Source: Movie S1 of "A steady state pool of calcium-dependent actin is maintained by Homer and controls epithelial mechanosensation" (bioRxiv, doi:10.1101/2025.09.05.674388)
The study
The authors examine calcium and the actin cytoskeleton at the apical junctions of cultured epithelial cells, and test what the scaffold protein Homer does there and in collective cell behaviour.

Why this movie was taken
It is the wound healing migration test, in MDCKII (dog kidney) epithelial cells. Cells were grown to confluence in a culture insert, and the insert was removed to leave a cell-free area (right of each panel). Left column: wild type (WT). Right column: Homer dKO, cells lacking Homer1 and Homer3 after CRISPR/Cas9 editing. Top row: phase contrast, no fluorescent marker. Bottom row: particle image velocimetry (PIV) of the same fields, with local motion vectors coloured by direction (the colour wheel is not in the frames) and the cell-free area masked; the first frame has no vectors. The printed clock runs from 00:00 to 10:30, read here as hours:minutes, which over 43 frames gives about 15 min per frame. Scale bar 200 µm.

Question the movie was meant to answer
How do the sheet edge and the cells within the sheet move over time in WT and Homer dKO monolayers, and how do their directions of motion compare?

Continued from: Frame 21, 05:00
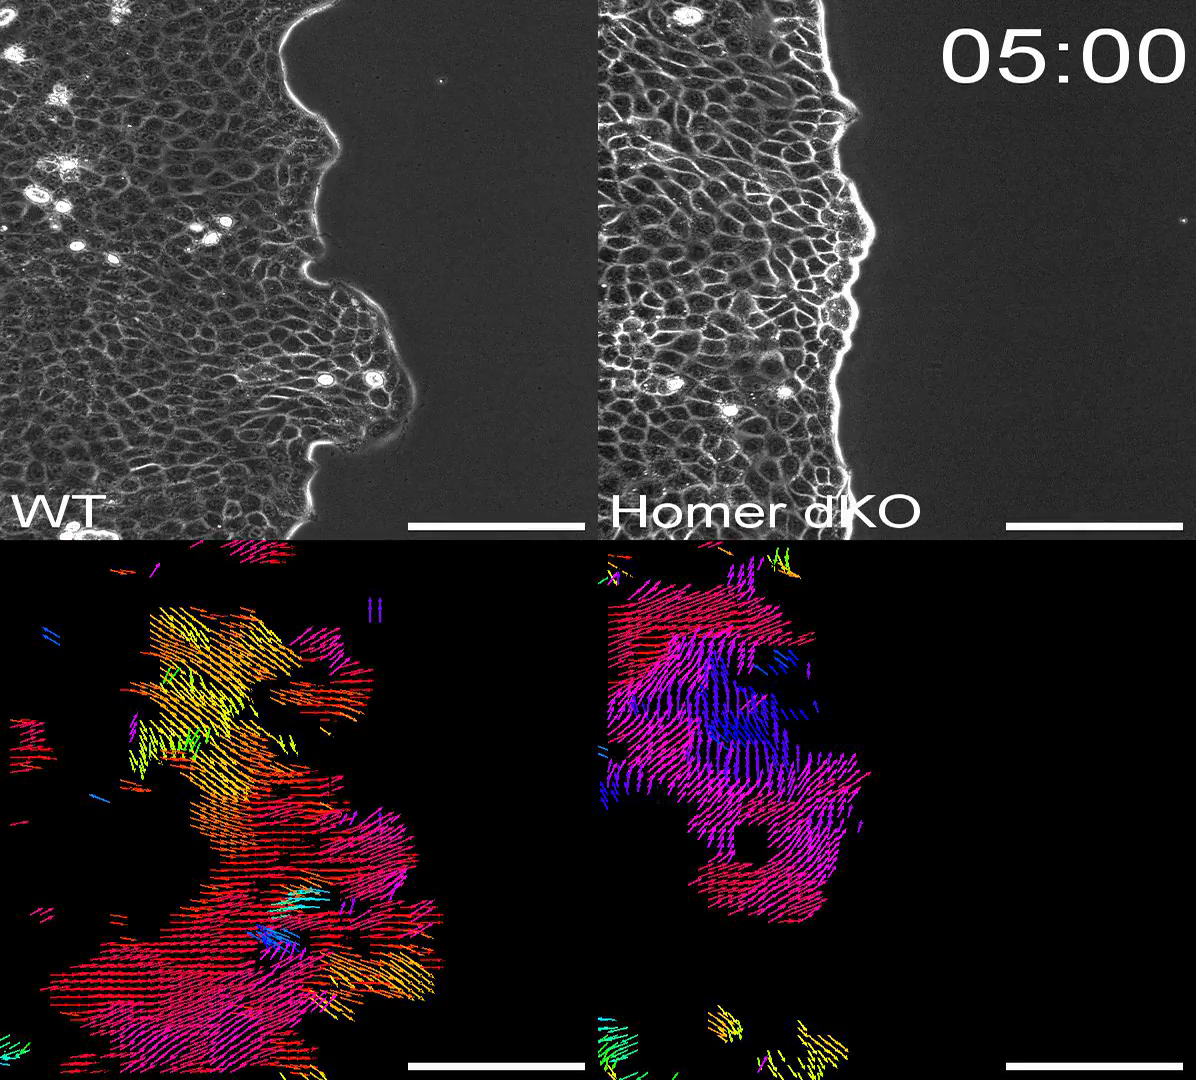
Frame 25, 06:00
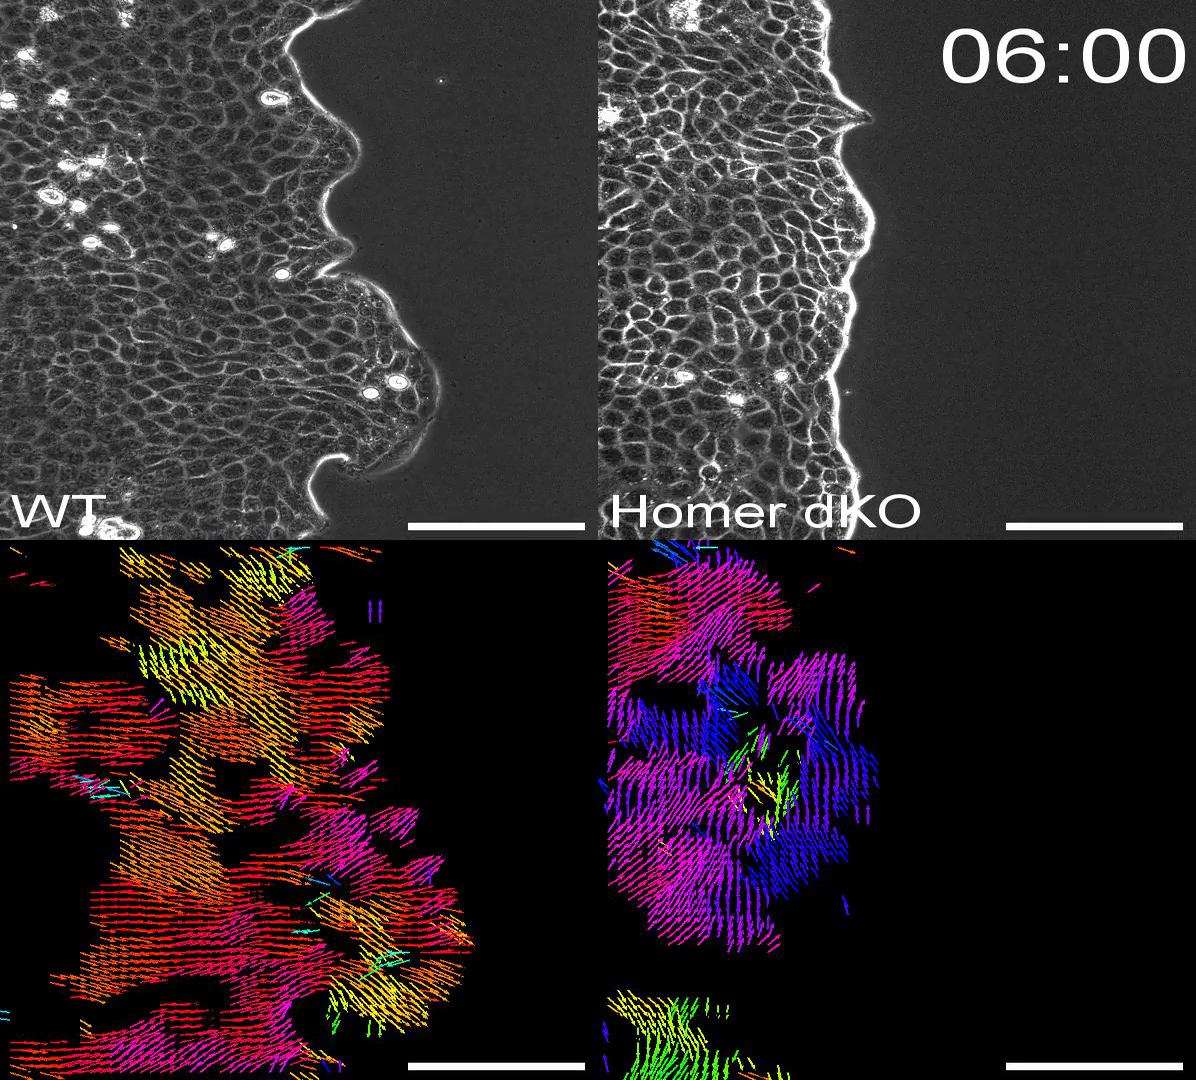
The WT sheet recruits its interior, with outward movement reaching over 350 µm behind the second margin by 06:00. Followers there turn parallel to the edge again, toward the lobe, at 05:15-05:30, then swing back outward, so their heading is repeatedly corrected. The lobe gains nearly 30 µm and the second margin about 20 µm, while a new bulge grows between them. Flow fans out at the lobe front, consistent with traction spread among several border cells. The rear rounded cell advances about twice as far as the front one; if loosely attached, both are weaker tracers of cells below than I assumed.

The dKO alignment I noted at 05:00 was transient: the stream behind the bulge rotates along or obliquely away from the border, while a group further along moves the opposite way. The bulge stalls, and only the pointed protrusion sharpens, by roughly 15 µm. dKO cells can thus move together and protrude locally, but probably fail to sustain a link between the two.

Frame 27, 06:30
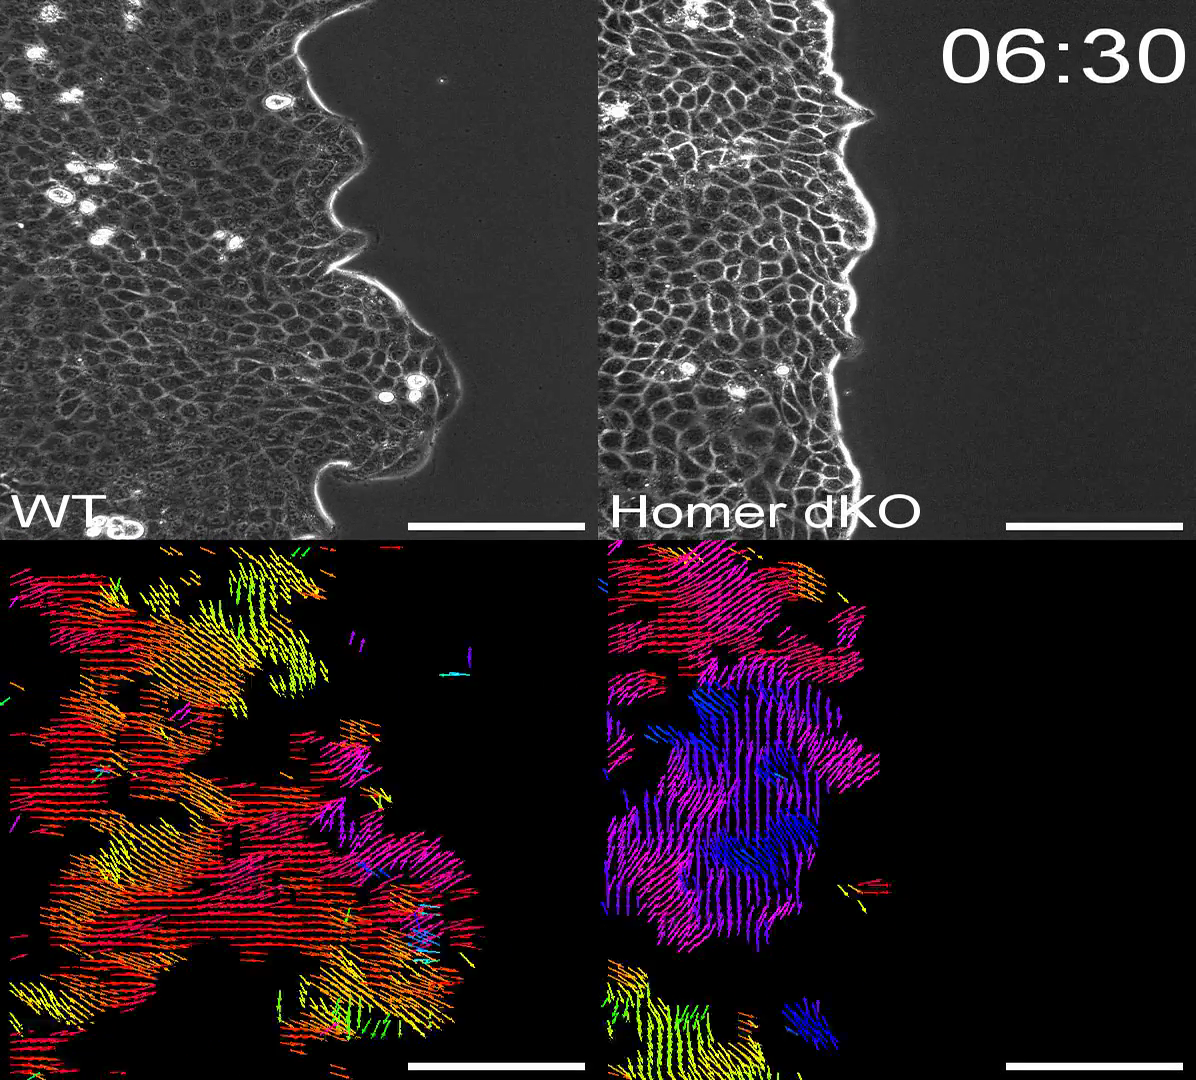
WT cells briefly share one outward movement, then channel it back toward the lobe. By 06:15 outward motion spans most of the sheet, but by 06:30 it has faded just behind the second margin, where followers again run along the edge toward the lobe. The second margin gains only about 10 µm. The lobe gains about 25 µm in half an hour, nearly twice its recent pace, with a thin, lamellipodium-like front and an unbroken outward stream behind it, and the bulge between lobe and second margin gains about 20 µm. The burst therefore accompanies the broadest outward movement so far; stronger pull at these fronts could draw neighbours along, though active follower crawling fits too. A rounded cell from the lobe's base seems to cross to its front, far faster than the sheet, supporting my doubt about such cells as tracers.

Homer dKO cells rotate from obliquely backward to mostly along the border, turning outward behind the pointed protrusion. Its tip and the bulge barely advance, while another small protrusion, roughly 15 µm long, forms further along, away from the main stream. Protrusion and follower flow thus remain poorly matched.

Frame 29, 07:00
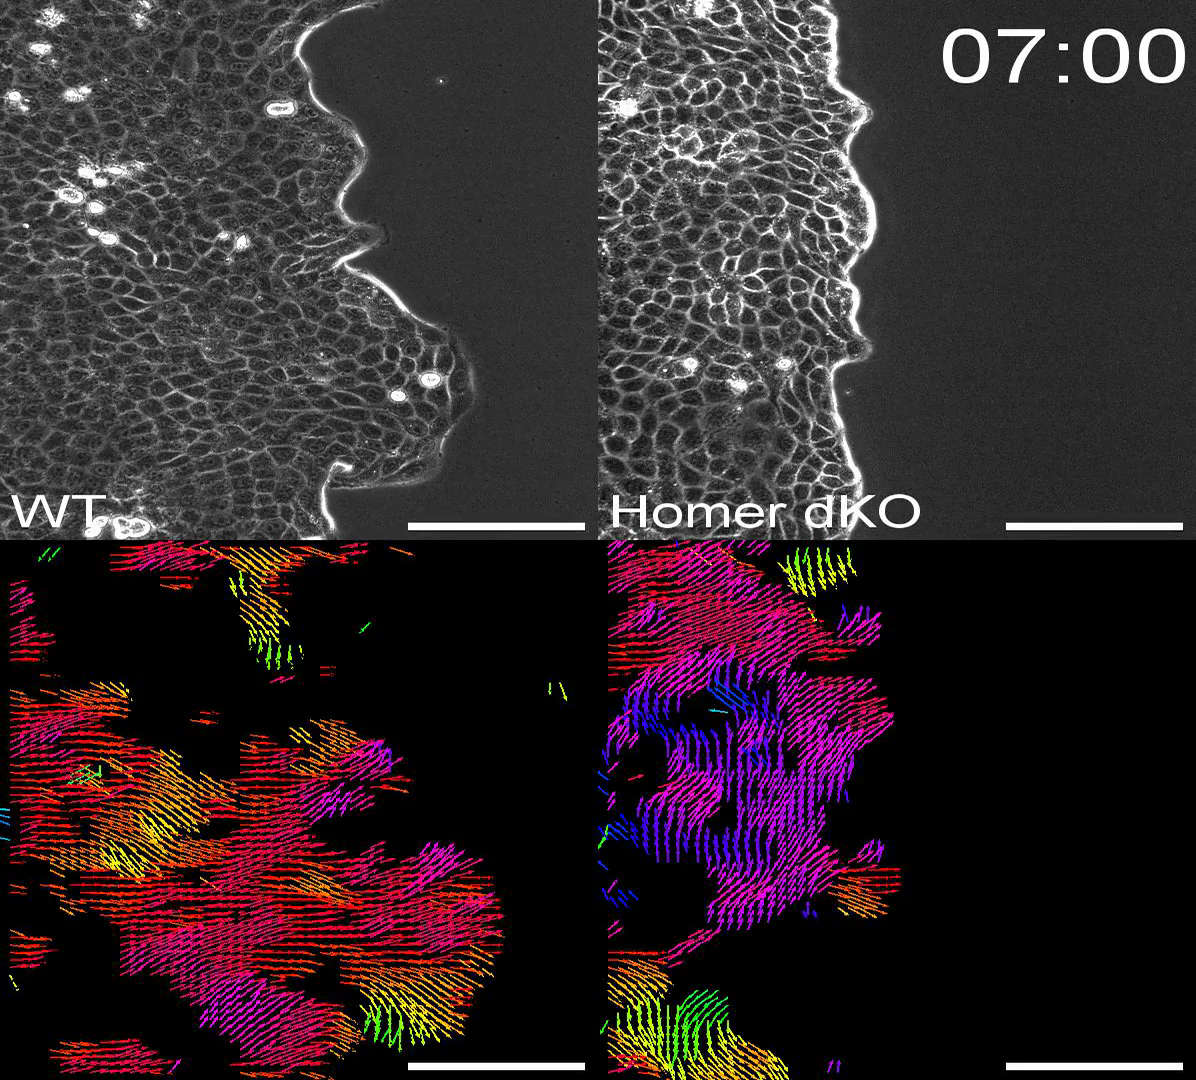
WT cells reorganise their outflow around the lobe while the second margin stalls. At 06:45 followers behind that margin move along the edge or obliquely back, and by 07:00 most have slowed, leaving a small stream. The lobe's stream narrows, then broadens within 15 minutes, taking in cells on its far flank and linking with flow toward the intermediate bulge. That bulge gains roughly 15 µm. The lobe also gains only about 15 µm, so its earlier burst was brief, and wider recruitment did not speed the front; cell spreading or drag from the stalled margin may limit it.

Homer dKO cells begin to turn from along the border toward the gap, especially near the edge, while a core still moves along it or obliquely back. The youngest protrusion gains about 10-15 µm as outward flow grows behind it, so my 06:30 view of poor matching needs softening. The older pointed protrusion blunts without advancing, despite outward flow behind it, and the main bulge stays put. Outward alignment alone is therefore not enough; probably border traction or spreading is also limiting.

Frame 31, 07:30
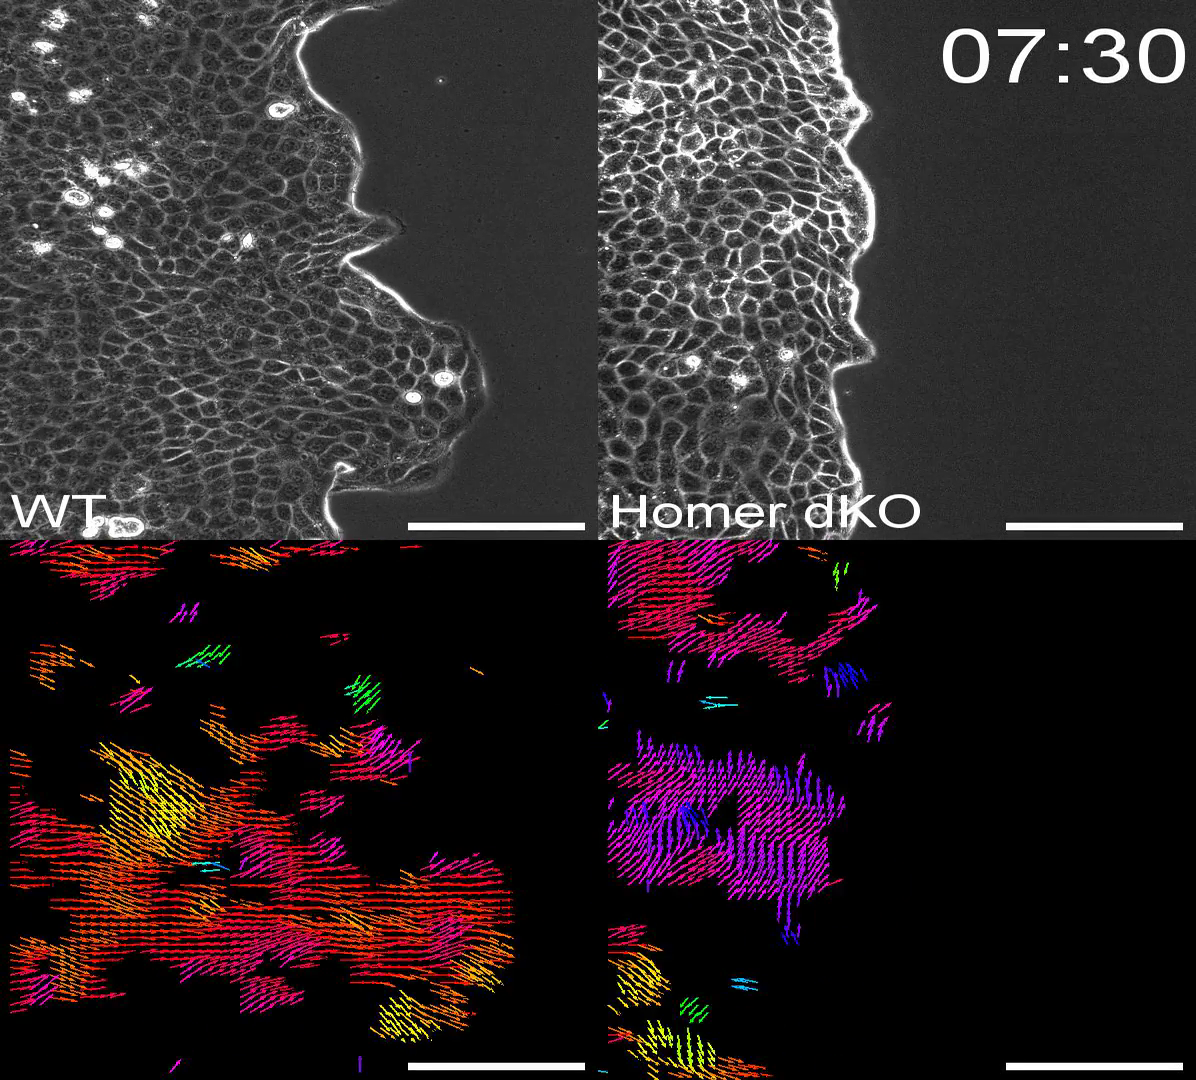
WT cells consolidate their outflow into one deep, lobe-directed stream. By 07:15 recruitment on the lobe's far flank has mostly faded, while outward motion extends rearward until, by 07:30, it reaches roughly 350 µm behind the adjoining border. Interior followers from the second margin's side turn obliquely into this stream, and most cells near that margin stay slow. The lobe again gains only about 15 µm, so deeper recruitment does not speed its front; probably front spreading or cell supply limits the pace. The intermediate bulge gains about 15-20 µm and sharpens into a finger, fed by its own small stream.

Homer dKO cells do not sustain their turn toward the gap. The core keeps moving along the border or obliquely outward, but motion fades in cells behind the main bulge, leaving it stalled. Outward flow behind the youngest protrusion vanishes by 07:15, so the matching I credited at 07:00 was brief; its tip still sharpens, gaining perhaps 5 µm. Border protrusion and follower flow thus uncouple again, though slow motion may go undisplayed.

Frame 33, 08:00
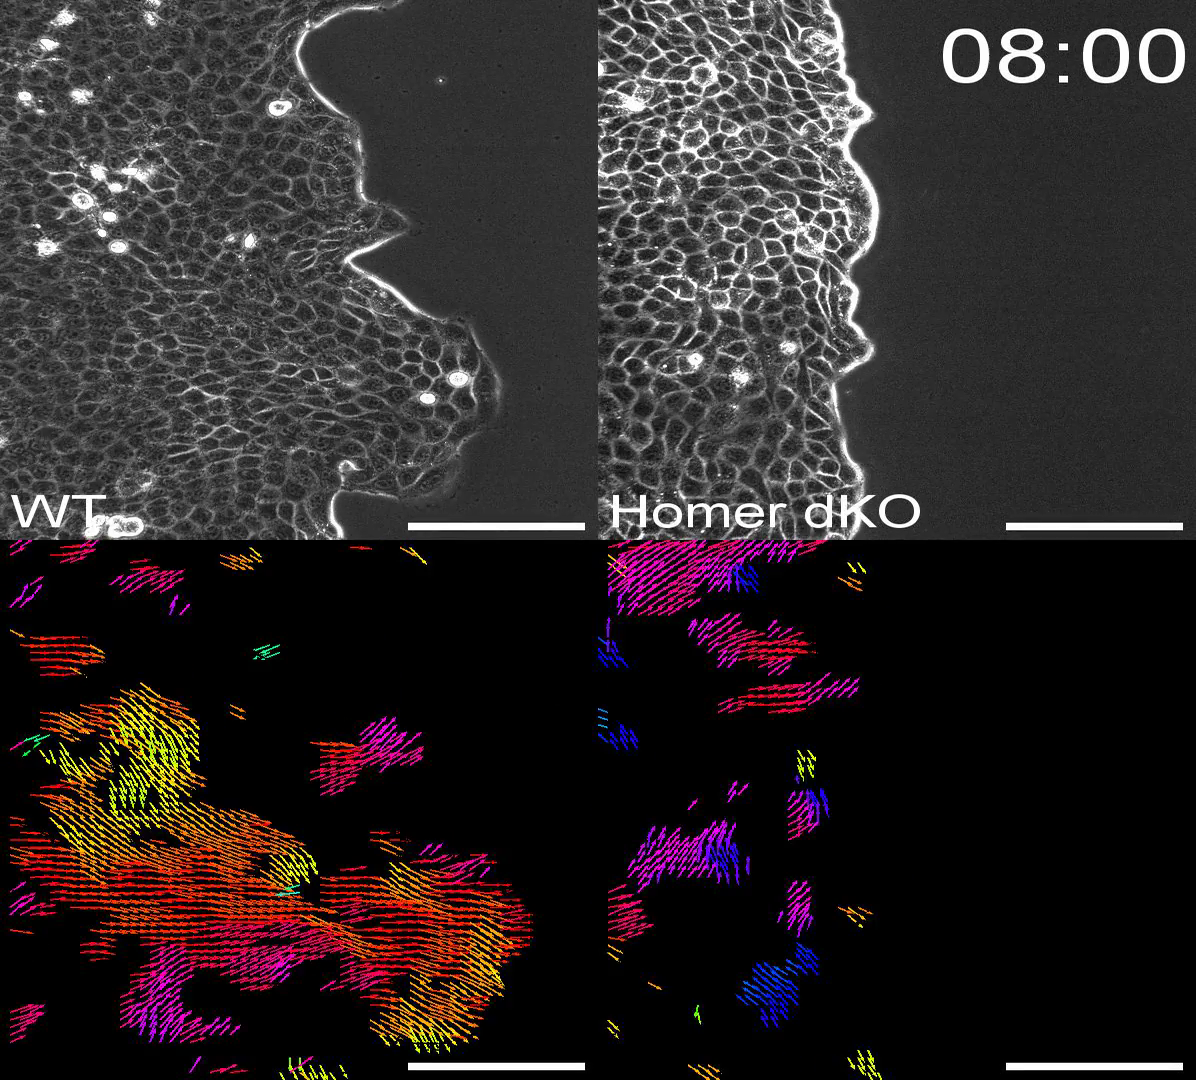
WT cells now converge on the lobe's stream from both sides. By 07:45 it is nearly unbroken from deep in the sheet to the front. Interior followers on the second margin's side keep turning along the edge or obliquely outward into it, while cells on the opposite flank turn inward to meet them. At the lobe front movement fans out again, as expected if supply narrows behind and border cells spread ahead. The lobe and the finger each gain about 15-20 µm, little more than before, while the second margin stays put, so wider recruitment again barely changes front speed. One cell with a ruffling, lamellipodium-like edge leads the finger.

Homer dKO cells briefly enlarge their coordinated domain, turning partly outward by 07:45, but it breaks into small patches by 08:00. Cells behind the youngest protrusion move obliquely back as its tip blunts, and the main bulge barely advances. Homer loss thus seems to weaken the persistence of shared movement more than its formation, although slowing below the display limit would look similar.

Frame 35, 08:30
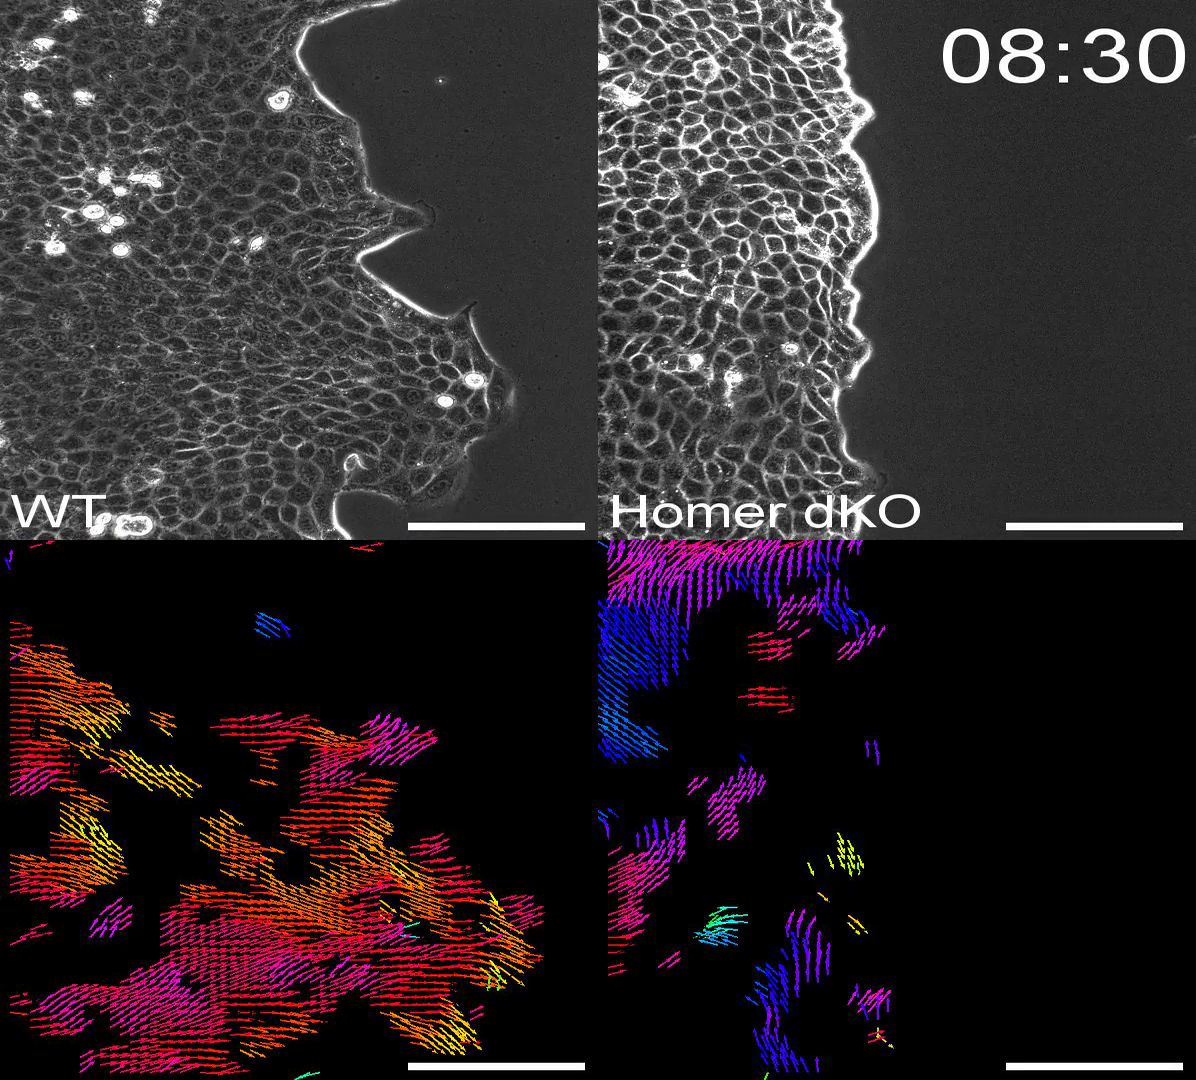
WT cells now couple the finger and the lobe into a joined outflow. By 08:30 the finger's small stream has extended rearward and merged with the lobe's, and even the cleft between them advances. The finger tip gains about 20 µm behind a thin, ruffling lamellipodium-like front, at or slightly above the lobe's pace of about 15 µm. Its tip cells have probably become a second traction site. Movement along the edge in the interior largely gives way to outward flow, while recruitment spreads on the lobe's far flank. The lobe's unchanged pace again suggests that follower supply does not set its speed.

Homer dKO cells at last spread into the gap at one site: beyond the youngest protrusion a broad, thin lamellipodium emerges and the border there gains about 20-25 µm in half an hour, a pace like that of the WT fronts. Almost all followers displayed behind it still run along the border, so spreading here precedes any outward flow, as expected if a leader cell protrudes first. Elsewhere a large domain rebuilds but its parts diverge, some heading obliquely outward, others along the border or back into the sheet, so shared movement can grow without a stable outward heading. The main bulge stays put.

